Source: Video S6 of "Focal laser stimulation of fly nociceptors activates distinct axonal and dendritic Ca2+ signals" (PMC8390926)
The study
The authors aim a focused 405-nm laser at or near class IV dendritic arborization neurons, pain-sensing cells with branched dendrites under the cuticle of Drosophila larvae, and record calcium signals in their dendrites, axon and cell body.

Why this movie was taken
It belongs to the experiments in which the laser is aimed directly at the neuron, at different powers; this one is at 80% laser power. Larvae (68–72 h after egg laying) are unanaesthetised and held in a PDMS device. Class IV neurons express GCaMP6f (green, brighter when calcium rises), apparently ppk-Gal4 driving UAS-GCaMP6f. Single panel, spinning disk confocal, 8–10 frames per s. Printed clock runs from -12 to 25 s; zero is presumably the laser pulse (0.1–0.2 s). A white dot is drawn on the first frame; it probably marks the laser target, but this is not stated. Spot width is not stated. Scale bar 50 µm.

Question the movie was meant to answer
Does calcium in the neuron change after the laser pulse, and if so where, when and for how long?

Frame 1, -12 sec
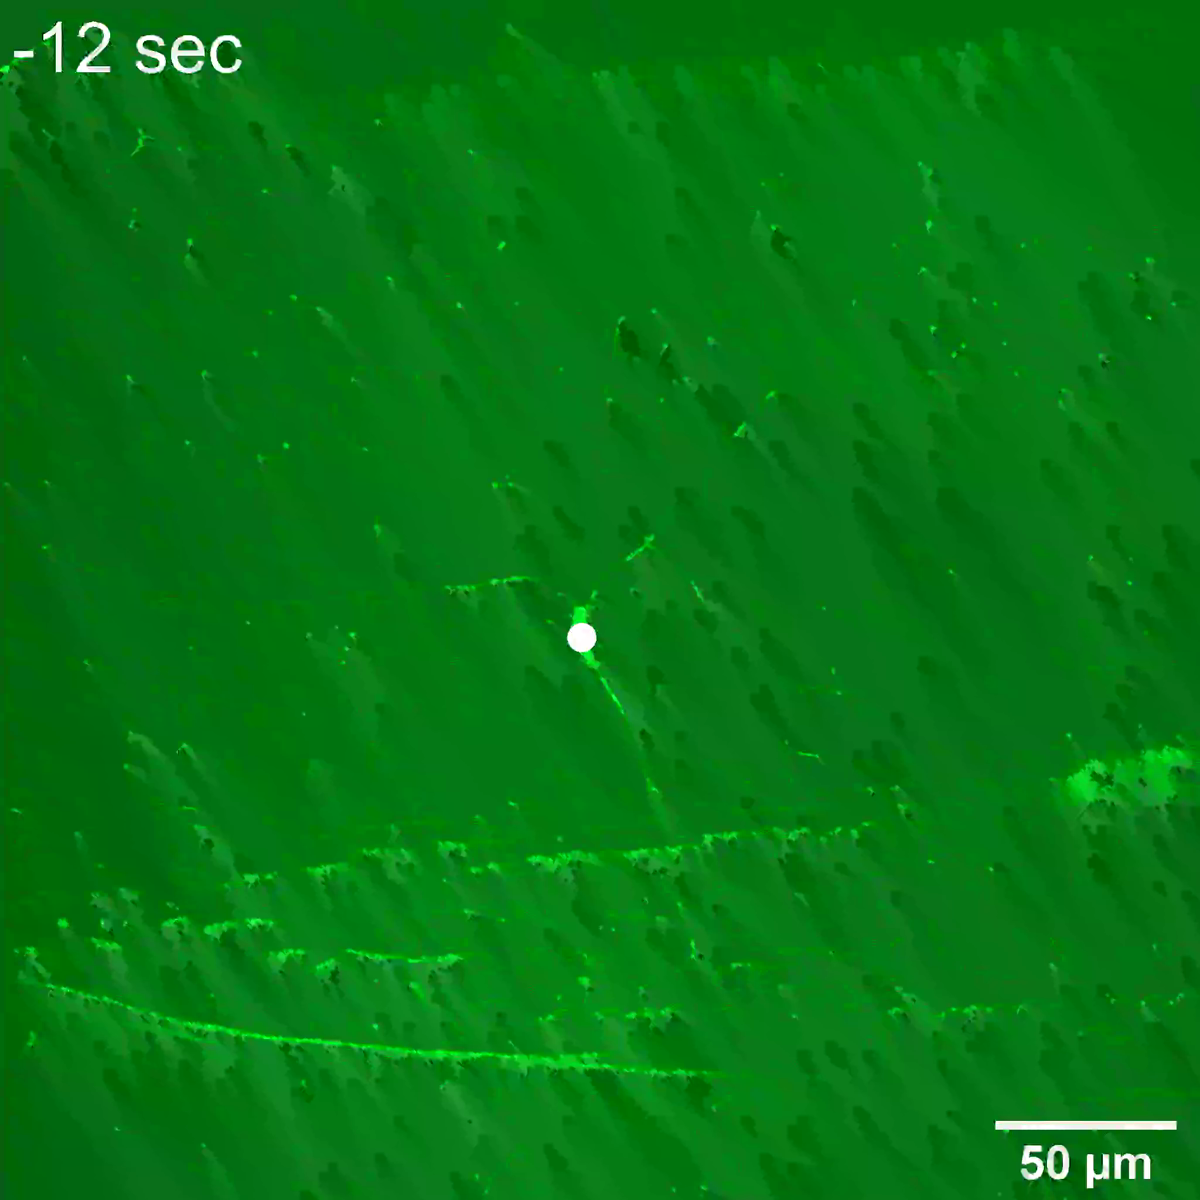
A class IV neuron spreads its branched dendrites over the epidermis just beneath the cuticle and sends one axon to the ventral nerve cord. In other work, harmful heat, harsh touch and short-wavelength light depolarise these cells through channels and receptors such as Painless, dTrpA1, Piezo, Pickpocket and Gr28b. Voltage-gated calcium channels can then carry the signal through the arbor, while axonal spikes drive the larva's escape rolling. GCaMP6f reports the resulting calcium, not voltage, and lags behind it.

Here the neuron is probably at rest, 12 s before the presumed pulse. The part of its cell body not hidden by the target mark is already bright, close to the display's ceiling, so a resting soma holds plenty of GCaMP6f and leaves little room to show a calcium rise. Short stretches of a few proximal processes also show. One longer process leaves the soma; it could be the axon or a primary dendrite. Most of the arbor merges into background, as expected when calcium is low and GCaMP6f is dim in thin processes, though thin branches may also lie out of focus. The long bright streaks and the patch away from the soma are probably cuticle folds or other autofluorescent tissue.

The mark suggests that the 405-nm beam will hit the soma itself. At 80% power it could excite the cell through light-sensing pathways, heating or membrane damage, and a calcium rise alone would not separate these.

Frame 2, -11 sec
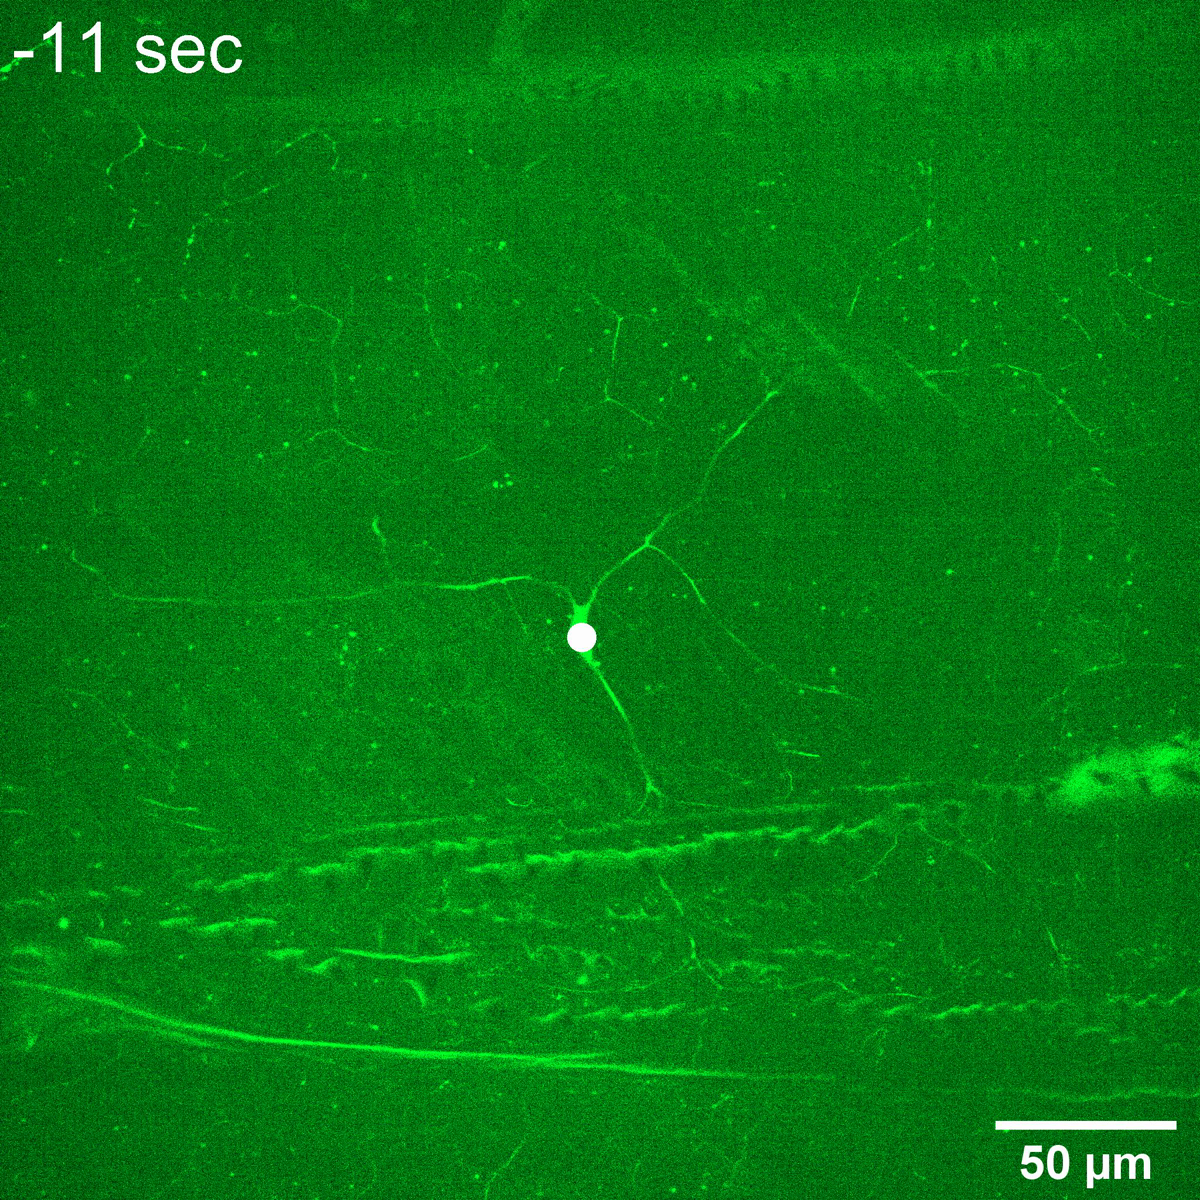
The neuron is still at rest, and nothing here points to a calcium rise. The arbor appears all at once, without a brighter soma or a spreading front, because the heavily compressed first frame had erased the fine branches. That corrects my earlier note: their absence there was not evidence of low calcium.

Resting GCaMP6f is enough to trace three main processes from the soma. One runs far to the side, one splits into two long branches, and the one I thought might be the axon forks about 50 µm out, which makes a primary dendrite more likely. The axon is therefore not yet identified. Thin segments farther out are probably higher-order dendrites dipping in and out of focus, some perhaps from neighbouring class IV cells. The serrated rows still look like cuticle folds.

This frame, not the first, is the usable baseline for judging the response to the pulse.

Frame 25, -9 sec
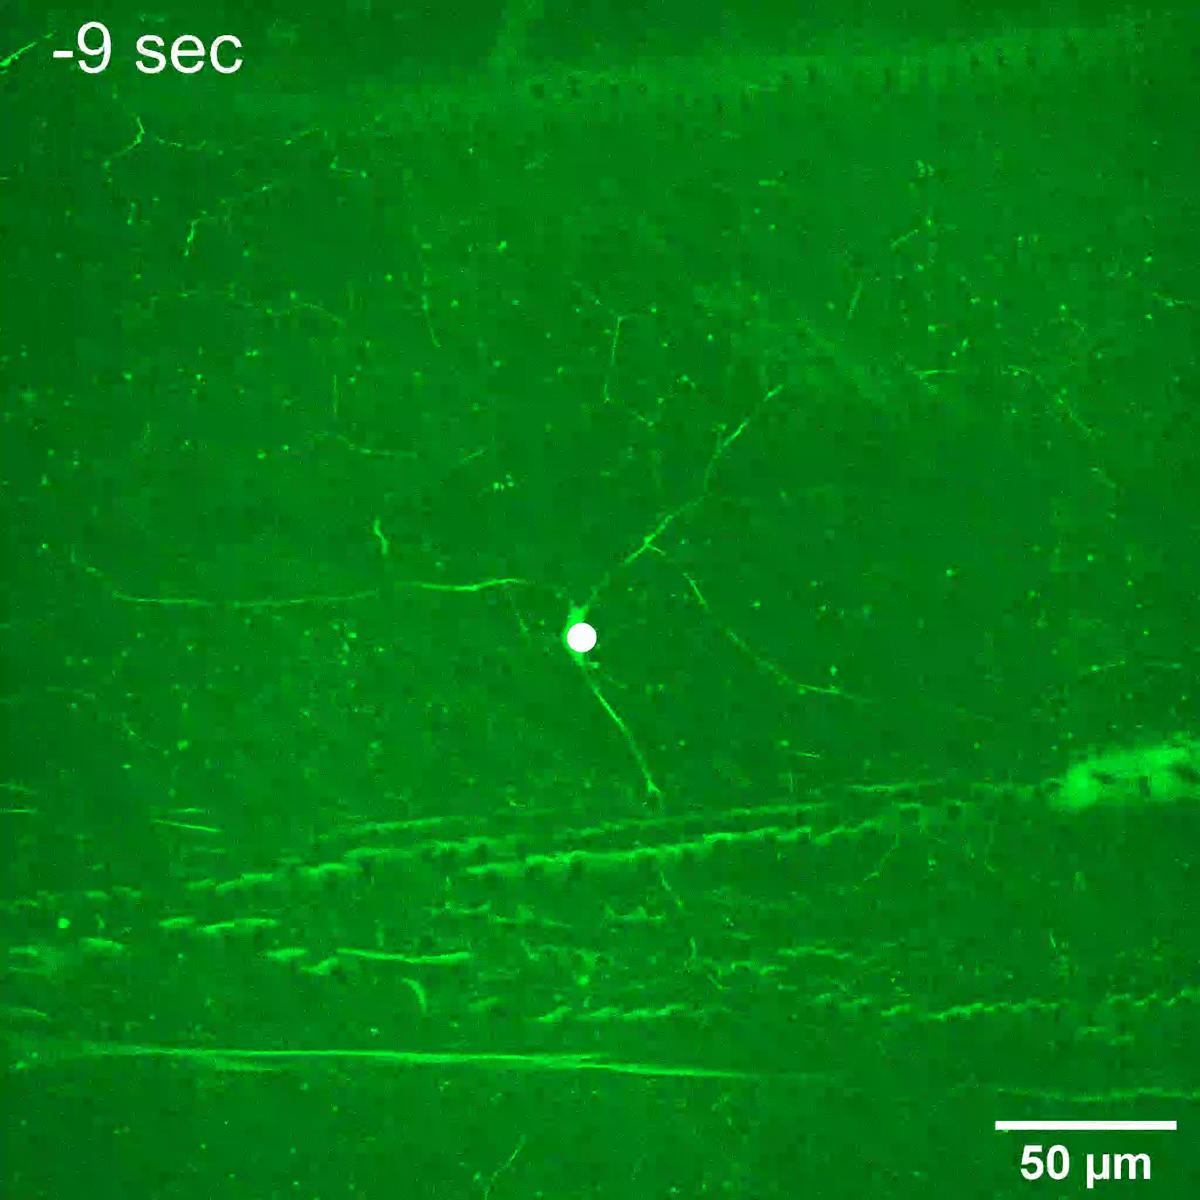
The neuron stays quiet for these two seconds. Neither the soma nor the three main dendrites show a sustained GCaMP6f rise, and no wave of calcium travels along them. The visible part of the soma is no brighter than before, so the imaging light alone is not driving a detectable response, though the mark hides much of the cell body. The finest branches and some dendrite stretches look broken or fainter, but compression blurs them, so this should not be read as falling calcium.

The larva, however, moves. Within the first second the long streak below the serrated rows goes from curved to nearly straight, and the lower edge of the soma and the first stretch of its trunk shift sideways by about 3-4 µm, then hold. The serrated rows and the junction where the upper dendrites leave the soma move by less than about 1 µm, so this is a local tug on the body wall rather than a whole-body shift. The unanaesthetised larva is probably relaxing a muscle or cuticle fold there. Such movements can change which branches are in focus, and could mimic calcium changes later.

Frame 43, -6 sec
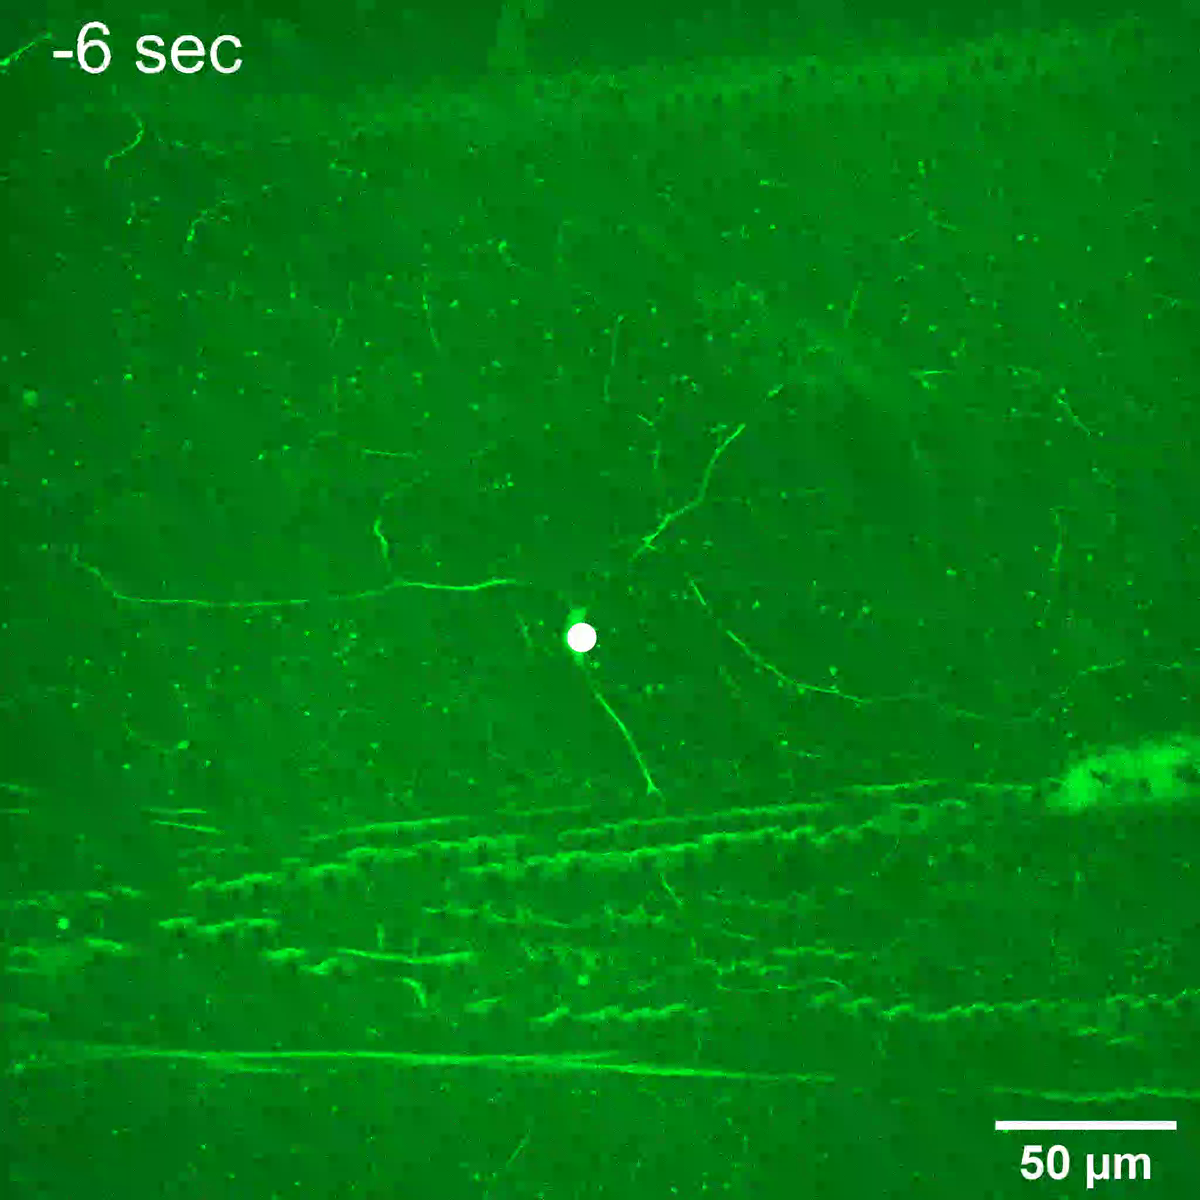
The neuron remains at rest, with no calcium event in the soma or arbor. The visible rim of the cell body does not brighten, and no front of GCaMP6f signal travels along the dendrites.

Individual branches do change, but in opposite directions. The branch curving away from the forked dendrite becomes traceable farther outward, and a thin distal segment emerges beyond it. Meanwhile the stem joining that fork to the soma fades, as do fine branches on the far side of the arbor. A calcium rise spreading through connected dendrites would not readily give this patchwork. The changes fall almost entirely in two steps about 1.5 s apart, when the background grain changes over the whole field, so compression refreshing the picture probably sets them; slight focus differences or small local calcium changes beneath cannot be excluded.

The main dendrites and cuticle folds stay in place, and the long streak stays straight, so the larva makes no large movement.

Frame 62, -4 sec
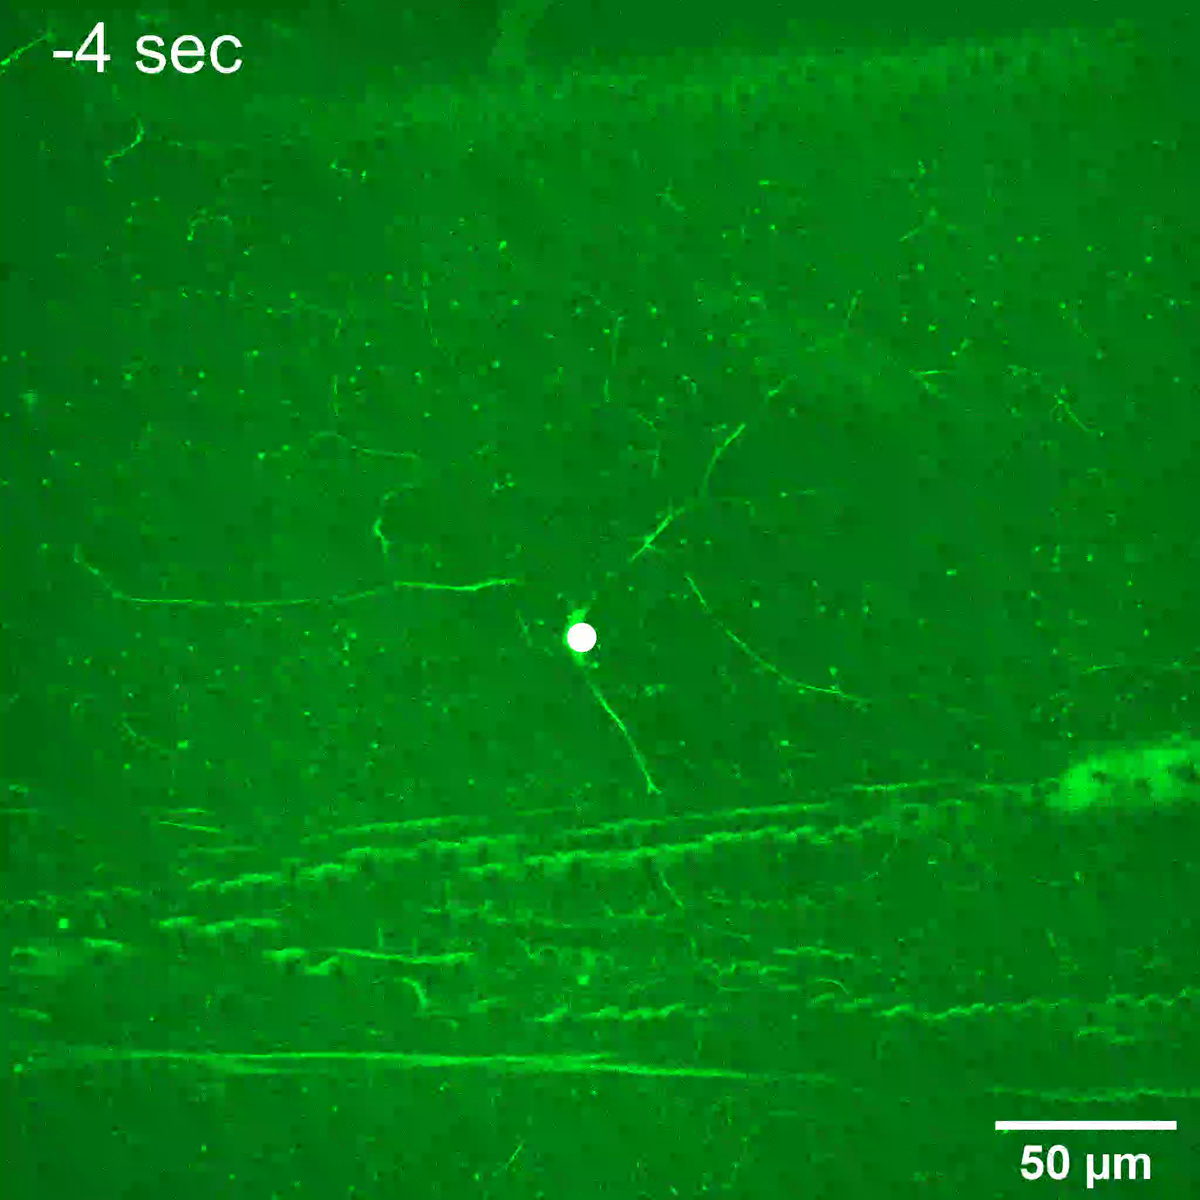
The neuron is still at rest 4 s before the presumed pulse. GCaMP6f stays steady in the visible rim of the soma and along the main dendrites, with no spreading calcium front. The larva holds still too: soma, dendrites and cuticle folds keep their positions, so body movement should contribute little to the signal at this point.

Only the faint, fine branches differ. Several thin segments on the far side of the arbor and near the soma become easier to trace, while the outer end of one long branch of the forked dendrite drops out. These changes again come in two steps, about 1.5 s apart, each with a change of the background grain across the field and almost no change between them. A compression refresh explains this better than calcium, which would have to rise and fall in separate branches at the same instants. The soma and thick dendrites therefore give the more trustworthy baseline.

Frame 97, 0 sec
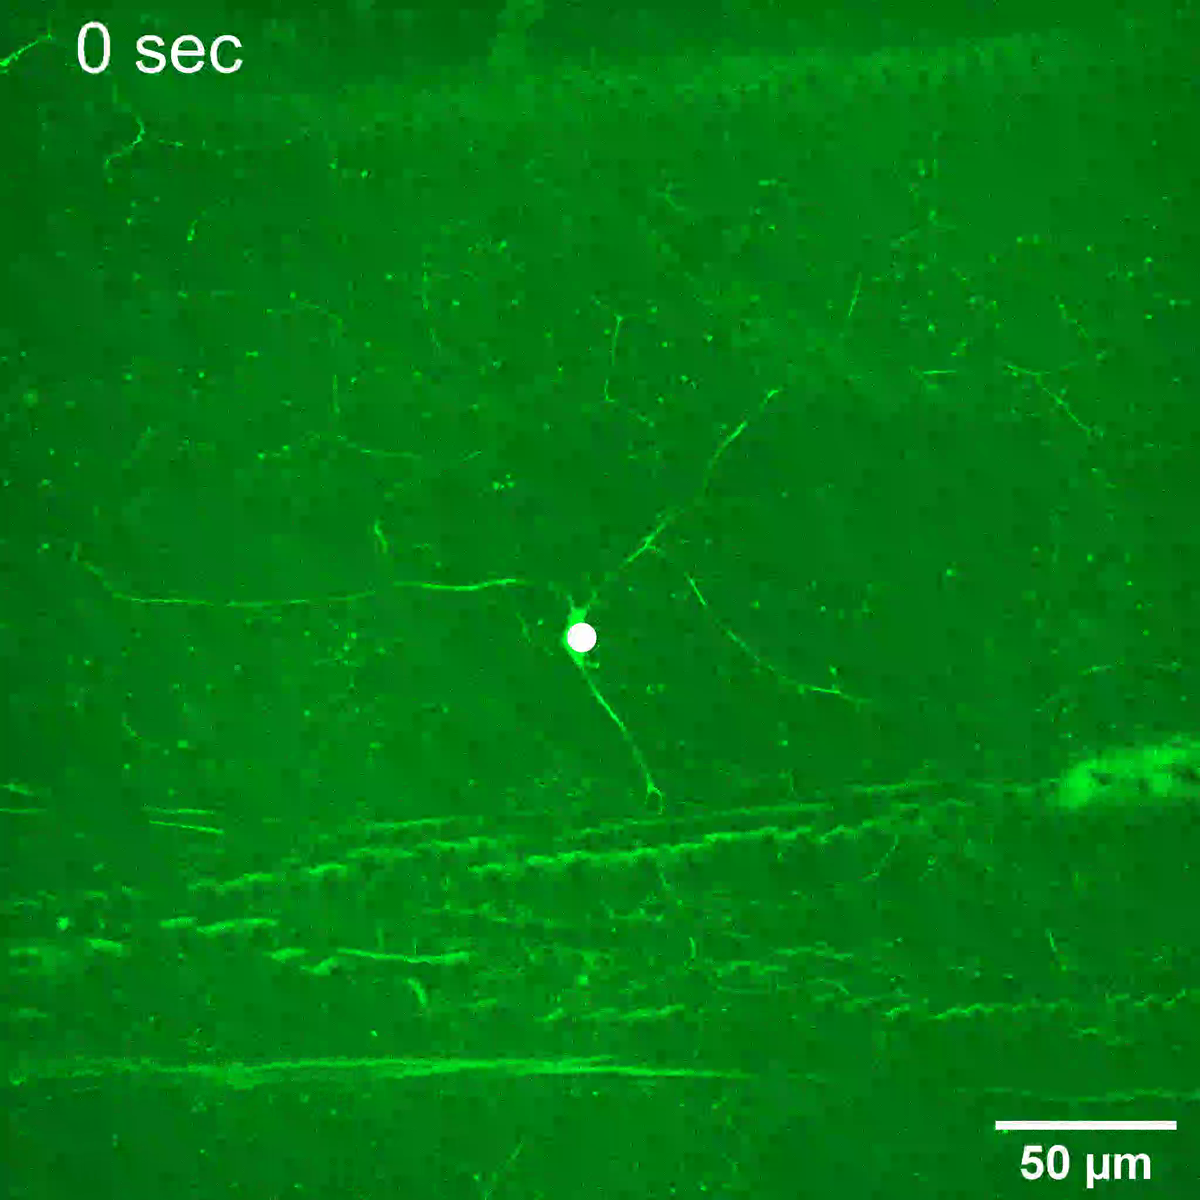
The neuron reaches the nominal pulse time still at rest, with no calcium response yet. GCaMP6f does not surge in the visible rim of the soma, and no front runs along the main dendrites. The stem joining the forked dendrite to the soma becomes traceable again about 2 s before zero, as do small processes at the cell body. These are patchy gains in clarity, so they fit focus or compression better than calcium entry. The thick dendrites, the cuticle folds and the autofluorescent patch meanwhile all dim by about a tenth together. Tissue without GCaMP6f cannot follow calcium, so slow bleaching or focus drift is already under way and will add to any later fading.

The larva does move slightly at the end: the long streak below the serrated rows broadens and sags by a few micrometres on one side, while the soma and rows hold still. This is probably another local shift of body wall or deeper tissue, and nothing links it to the neuron firing.

The clock shows whole seconds and the target mark still covers the soma, so the pulse may not have arrived, or GCaMP6f may not yet have had time to respond.

